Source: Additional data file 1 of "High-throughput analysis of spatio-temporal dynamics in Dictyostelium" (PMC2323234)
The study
The authors grow many clonal populations of the social amoeba Dictyostelium discoideum in parallel, starve them on agar in six-well plates, and use a camera robot to film their development, comparing insertional mutants with the parent strain.

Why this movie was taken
It is the wild-type reference (strain AX4) for the first half of the imaging session. Cells were washed out of growth medium and settled as a monolayer on 1% non-nutrient agar at about 7,000 cells/mm². There is no fluorescent marker: the images are grayscale dark-field views, in which local brightness can change with cell shape, including shape changes in response to extracellular cAMP. These are the original images, not the frame-subtracted version (Additional data file 2). Single panel, one well, about 16.8 mm × 12.6 mm, 22°C. Methods give one image per 40 s, 800 frames; the caption says the first 10 hours, the text 10.5 h, while 800 × 40 s is about 8.9 h, so exact times are uncertain. No clock or scale bar is visible in the first and last frames.

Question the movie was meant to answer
How does a wild-type population change in appearance and spatial organisation over the first hours after starvation, and when?

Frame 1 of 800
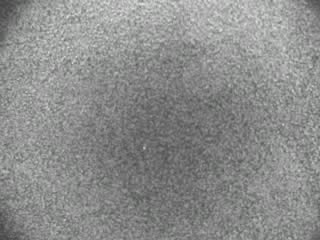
About one and a half million Dictyostelium amoebae, by the stated density, lie in this field as a monolayer on nutrient-free agar, each about 10 µm across and too small to resolve here. While fed, they live as solitary bacterial hunters or, like AX4, by drinking liquid medium. From other work, starvation switches on a developmental programme: cells make the cAMP receptor cAR1, the adenylyl cyclase ACA and secreted phosphodiesterase. A cell that senses cAMP makes and releases more, then adapts, while phosphodiesterase clears the signal so that it can respond again. This excitable relay carries waves from cell to cell, and cells crawl toward the wave source, join head to tail into streams and gather into mounds. Stimulated cells change shape and scatter light differently, so dark-field can show waves without a label. The movie asks when wild-type cells first signal collectively, and how that organises them in space.

For now the population shows no collective order. The lawn has a fine, even grain, with no bands, spirals, streams or mounds; the broad dim centre and dark corners probably reflect illumination. The cells have probably only begun to express the relay machinery, although one still image cannot exclude weak or unsynchronised signalling.

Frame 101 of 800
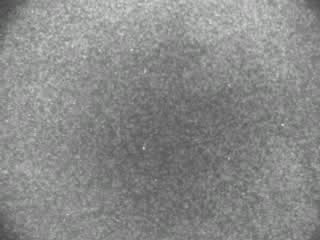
The starving amoebae are still a disordered lawn after a little over an hour (about 65 to 80 minutes, depending on which stated duration is right), with no bands, spirals or streams in the frames sampled. What does change is the lawn's texture: its coarse light-and-dark grain fades gradually, mostly from about a third of the way into the interval, and across the whole field rather than spreading from a point. That argues against a relayed cAMP wave. More probably, cells that had settled unevenly are flattening onto the agar and crawling apart at random, so that they scatter light more uniformly; drying of the surface film or image compression could also soften the grain.

In other work, the first hours of starvation are spent building the relay, as low-level cAMP pulses raise cAR1 and ACA expression. These cells are probably in that phase, still too weakly excitable to pass a signal across the lawn, although faint or brief local pulses could be missed here.

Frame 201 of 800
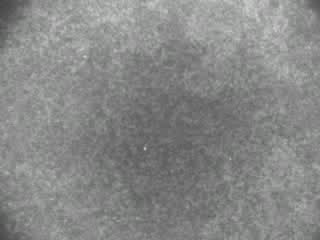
The amoebae begin to signal collectively in this interval, which ends about 2.2 to 2.6 hours into the recording. The still images show only a lawn whose grain keeps softening, but when successive frames are subtracted, faint narrow fronts travel across it from about frame 105 to 120, at roughly 1.2 to 1.5 hours. The first fronts are short, ragged arcs near the edges of the view; the dim centre could hide weaker ones. They repeat every 8 to 9 minutes at first and every 5 to 6 minutes by the end, and move at roughly 0.4 mm per minute. A front this fast is a relayed signal, not migrating cells: each responding cell probably changes shape and scatters light differently as cAMP passes. In other work such light-scattering waves come from locally synchronised cell movement as the cAMP wave rises (PMC6478855).

The fronts break where they meet, and their free ends curl up. By the end, about 30 rotating spiral cores lie in view. A spiral end keeps re-entering tissue that has just recovered, so it can send out waves without special pacemaker cells. The shortening period fits rising excitability, probably as cAR1 and ACA accumulate. No streams or mounds form, so signalling precedes visible gathering.

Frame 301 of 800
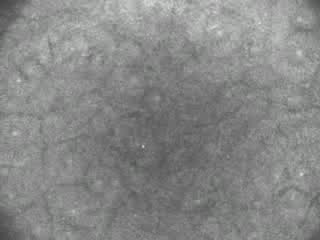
The signalling amoebae now divide the lawn into local territories, which become visible at about 3.3 to 3.9 hours. Waves cross the whole lawn throughout the interval, seen by subtracting successive frames. About 30 spiral cores persist in nearly fixed places, roughly half turning each way. Their period shortens to 4 to 5 minutes and then holds steady almost everywhere, while the wavelength falls from about 2.2 to 1.3 mm and the speed from about 0.4 to 0.3 mm per minute. In other work, wave period and speed likewise fall as aggregation starts, because cells have less time to recover between waves (PMC10027319).

Late in the interval this hidden pattern begins to show in the still images. Small bright foci appear at spiral cores, probably where cells crowd and scatter more light, and an incomplete mesh of thin dark lines develops between them. Many dark lines already lie where fronts from neighbouring spirals collide and vanish, far more often than chance predicts. Cells just excited from one side cannot refire, so each front ends there; cells on the two sides probably start moving apart, toward opposite sources. The territories are therefore set by the waves before the cells have gathered, and no mounds are evident yet.

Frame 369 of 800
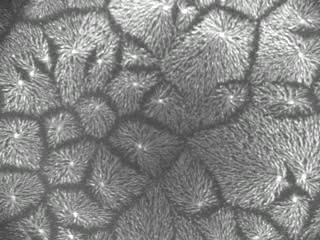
The territories now become aggregation fields: over about 45 to 54 minutes, ending at roughly 4.1 to 4.8 hours, cells inside each one draw together into streams pointing at its focus. The spiral waves keep turning every 4 to 5 minutes as this starts, with crests only about 1 mm apart and slowed to about 0.25 mm per minute. They can be followed to about frame 350, then are lost in the coarsening stream texture, so their later absence says little about signalling. The dark lines stay in place along the collision lines of the waves and widen to nearly half a millimetre, as cells probably vacate them toward opposite centres. Radial texture appears first around some foci, then fills nearly every territory and coarsens, while the foci, which lie at the spiral cores, brighten with little movement.

Such streaming probably comes from feedback: slightly denser groups release more cAMP and draw in neighbours. In other work, cells follow head to tail, with ACA enriched at the rear, held by newly made adhesion proteins. Territories range from about 2 to over 6 mm across, as expected if unevenly spaced spirals divided the lawn. Cells gathering toward wave sources strongly supports chemotaxis, though cAMP itself is not imaged.

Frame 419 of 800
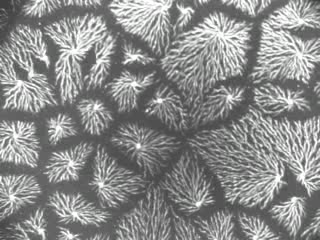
The aggregation fields are consolidating by about 4.7 to 5.5 hours: their amoebae are gathering into fewer, thicker, branching streams that converge on the established centres. Streams visibly fuse with neighbours and brighten while the agar between them darkens, as expected if dispersed cells crowd into them. This progresses steadily over roughly 33 to 39 minutes, somewhat later in the central territories, where uneven lighting may also mute the contrast.

The emptied borders widen to about 0.5 to 0.9 mm as stream tips retreat inward, strengthening the view that cells leave them toward opposite centres. An edge recedes only a few micrometres per minute, slower than single cells crawl in other work, perhaps because cells advance mainly during the rising phase of each cAMP wave.

Streams probably merge because each is a concentrated cAMP source attracting its neighbours, with adhesion holding cells together. Territories remain separate, and most cells are still in streams rather than mounds.

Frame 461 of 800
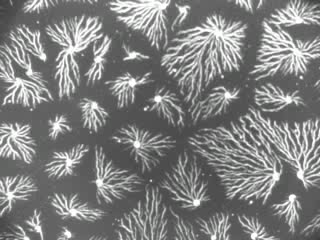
The amoebae are beginning to leave streams for mounds, at about 5.1 to 6.0 hours. Cells keep flowing inward, so branches fuse into fewer, cleaner cords while several centres swell into compact, rounded masses, most clearly in the central and lower territories. No tips are resolved.

Small territories shrink fastest relative to their size, whereas the largest still hold millimetres of stream because their outer cells have farther to travel. Many stream ends retreat gradually, roughly 5 to 10 µm per minute, though some in the largest fields barely move.

In the upper-left group, a small fan pulls clear of its larger neighbour and condenses around its own focus. This is not a branch breaking away: its focus lies where a separate spiral wave core had turned before streams formed, so its cells were probably drawn to their own source all along. Small bright clumps also become clearer in the emptied borders and along some streams, especially late. They are probably stragglers or stream fragments aggregating locally; most of those checked lie more than a millimetre from the nearest spiral core. Not every cell need therefore reach a main centre.

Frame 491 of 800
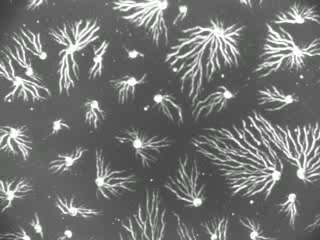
The amoebae are completing aggregation in the smallest territories, while the largest are still collecting cells, at about 5.4 to 6.4 hours. Two small groups in the left and upper-middle parts of the lawn draw most of their arms into compact mounds with only short remnants. Larger fields keep millimetre-long streams, thinned by fusion into fewer, more widely spaced cords. Stream ends retreat steadily, mostly by 150 to 300 µm in 20 to 24 minutes, with no sudden synchronous collapse. Similar speeds over unequal distances probably explain the staggered finish better than a difference in developmental age.

Centres hardly move, so cells come to them. Most streams remain continuous; in other work, excess counting factor weakens adhesion and breaks streams into smaller groups. The small clumps in emptied borders persist as separate, rounded aggregates, supporting the idea that some cells escape the main centres. In mounds, crowded cells probably experience high cAMP and begin prestalk and prespore differentiation, but no tips are resolved.

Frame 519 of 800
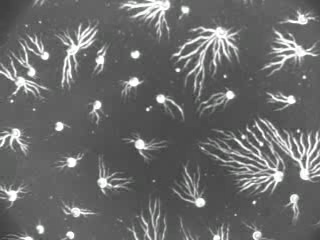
The amoebae are finishing aggregation group by group, at about 5.8 to 6.8 hours. Two small groups in the upper-middle and lower-left of the lawn absorb their last arms, leaving rounded mounds without visible streams. The small upper-right field loses most of its fan, but the largest fields still feed their centres through millimetre-long cords. Most stream ends withdraw steadily by some 150 to 350 µm in 19 to 22 minutes, so supply distance still best explains the stagger.

In the large right-hand field, two clumps grow more distinct among the streams without moving toward the centre. Their cells probably signal and adhere strongly enough to hold local recruits, so a territory need not end as one mound.

Several mounds show a bright rim or curl around a dimmer interior. In other work, mound cells often circulate around a centre, but surface reflections could look similar, and neither rotation nor tips can be resolved.

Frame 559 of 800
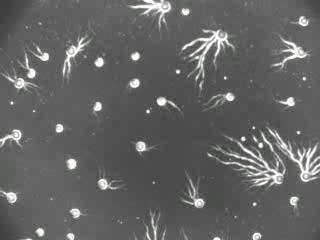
The amoebae have nearly emptied their streams in the smaller territories and are piling into free-standing mounds, at about 6.2 to 7.3 hours. At least three more groups in the upper-middle and left of the lawn absorb their last visible arms, while the largest fields still feed through cords. Many of those cords withdraw by some 350 to 650 µm in 27 to 32 minutes, somewhat faster than before. Some small groups' arms dim along their length while barely shortening, so cells probably drain inward faster than the tail can refill them.

In the large right-hand field, a short stream segment separates between the two stationary clumps, and a small aggregate stays behind as a stream end withdraws past it. Streams are therefore no longer all continuous; thinning has probably left too few cells to hold that link.

More mounds now show a bright rim, darker ring and bright centre. They are probably heaping into domes, but lighting contributes, and neither a tip nor rotation can be confirmed.

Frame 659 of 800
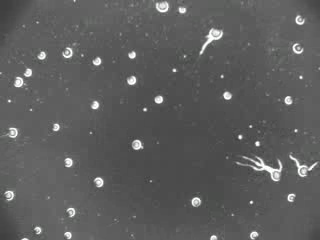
Aggregation is ending across most of the lawn by about 7.3 to 8.6 hours: the amoebae have drained into separate mounds, and only the largest fields still have substantial streams. The small groups empty first. The large fields then lose branches by fusion and withdrawal, until the upper one feeds through essentially one trunk. Their longest streams shorten by nearly 2 mm in 67 to 79 minutes, roughly 25 µm per minute, faster than earlier. With fewer cells joining at the tail, inward flow probably shows more directly as shortening.

In the large right-hand field, the detached segment merges early into the adjacent clump, not the main centre. This supports local recruitment, probably by cAMP and adhesion; the clumps persist as small aggregates.

Many mounds look slightly smaller and more sharply ringed, probably as cells compact into domes. The rims' gaps mostly face away from the field's centre, so the curls I linked to possible circulation are more likely lighting on curved surfaces. No tips are resolved.

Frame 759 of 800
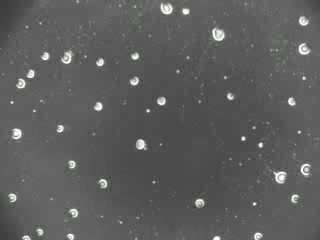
The amoebae have all but finished aggregating by about 8.4 to 9.9 hours: the last large fields drain into their mounds. The field at the right edge absorbs both arms first, the upper field then takes in its trunk, and the large right-hand field shortens and fuses a roughly 2 mm branched stream to a short stub. Supply distance still best explains that order. The receiving mounds become broader or rounder, consistent with the cells arriving.

The large right-hand stream also sheds cells. A bead forms at a retreating branch end, and a few tiny clumps remain stationary where branches had been. Thin tails probably lose contact and round up through local adhesion. The two larger clumps also persist, so the territory leaves several aggregates.

An upper-left mound becomes lopsided as its bright mass shifts a few hundred micrometres relative to neighbours. Its cells may be reorganising or beginning a tip, as prestalk cells do after mound formation in other work, but dark-field lighting on a leaning dome could look similar. No definite tip or slug is visible.

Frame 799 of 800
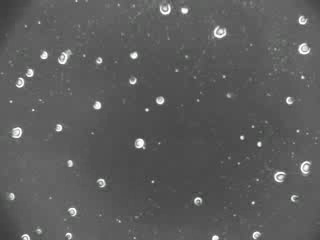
The amoebae finish aggregating, and some mounds begin to change shape, as the recording ends at about 8.9 to 10.5 hours. The large right-hand mound absorbs its last stub within roughly ten minutes, leaving no substantial stream. The isolated clumps stay put, so some cells remain outside the main mounds.

Several small mounds that finished early shrink, scattering about a third less light than at the start of the interval, while others hardly change. One in the right-centre fades much further, losing about two-thirds of its remaining scattered light and ending as a faint spot, without visible spreading or a new stream. Its cells are probably tightening into a tip or rising finger that scatters less light into the camera; collapse or dispersal is less likely. Larger, later-fed mounds stay bright, as expected if development is staggered.

The upper-left mound becomes oval and its bright mass shifts about 150 µm relative to its neighbours, leaving a faint patch behind. That makes real movement of its mass likelier than lighting alone. In other work, mound cells circulate around the centre while prestalk cells sort to the top (PMC9623536), so internal cell movement could reshape it, but no tip or slug is resolved.

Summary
Starving Dictyostelium amoebae turn from solitary cells into multicellular groups. From other work, cells relay cAMP pulses, crawl toward their source and adhere into streams. This movie shows the resulting light-scattering waves and cell movements, not the molecules.

The lawn shows no order at first. From about 1.2–1.5 h (frames 105–120), subtracting successive frames reveals faint travelling fronts. By 2.2–2.6 h (frame 201) they have broken up and curled into about 30 spirals. The wave period shortens from 8–9 to 4–5 minutes. By 3.3–3.9 h (frame 301) bright foci and thin dark borders show in the still images, and by 4.1–4.8 h (frame 369) cells form radial streams around the spiral cores, while borders empty where waves collided. Streams then fuse into fewer cords, and mounds are rounding up by 5.1–6.0 h (frame 461). Small territories finish first, several by 6.2–7.3 h (frame 559); the largest drain only by 8.9–10.5 h (frame 799), probably because their outer cells travel farther. Small isolated aggregates remain, and a few mounds change shape or fade.

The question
The wild-type population passes from an unsignalling lawn (frames 1–101) to broken waves and then spirals (by frame 201), visible territories (frame 301), radial streams (frame 369), thicker cords with compacting centres (frames 419–461) and finally separate mounds (frames 559–799). Dynamic order therefore appears about two hours before it shows in still images, and aggregation is essentially complete by 8.9–10.5 h.

The movie answers the spatial part clearly and the timing partly: the sequence is firm, but the stated durations differ by nearly a fifth. Weak signalling before frame 105 could be hidden by noise, and waves are lost after about frame 350, when stream texture swamps them. cAMP is inferred, and tips are not resolved.

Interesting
The waves lay out the final pattern in advance. More than four-fifths of the main mounds form within 0.8 mm of a spiral core present at frame 221, against about a quarter expected by chance, and streams part along the lines where waves collide. The match is clear. Spirals that owned the largest fields turned slightly faster early on (about 7.5–8 frames per turn against 8–9 around frames 167–216), then all converged on about 6. A faster source pushes its collision line outward, so this may explain unequal territories; that is a guess. Triggering extra or faster centres with a light-activated adenylyl cyclase would test it.

Some clumps stay put within a territory, and one captures a detached stream segment (frames 519–659). Two of them lie about 2 mm from any spiral core, so local signalling and adhesion may rival the main centre without a spiral there. The capture is fairly certain; the mechanism is not. Imaging cAMP and mixing in adhesion or counting-factor mutants would help.

Late on, one right-centre mound fades to a faint spot (frame 799). In the later-stage movie of the same sample, a small aggregate at that place soon elongates and moves off like a slug, so the fading was very probably tightening toward a finger, not collapse. The shifting upper-left mound instead stays round for a long time there, and its surface pattern turns, as do those of two other large mounds. Its shift therefore probably reflects moving cells inside a mound and not an early tip. Side-view imaging with a prestalk reporter such as *ecmA* would settle when tips form.

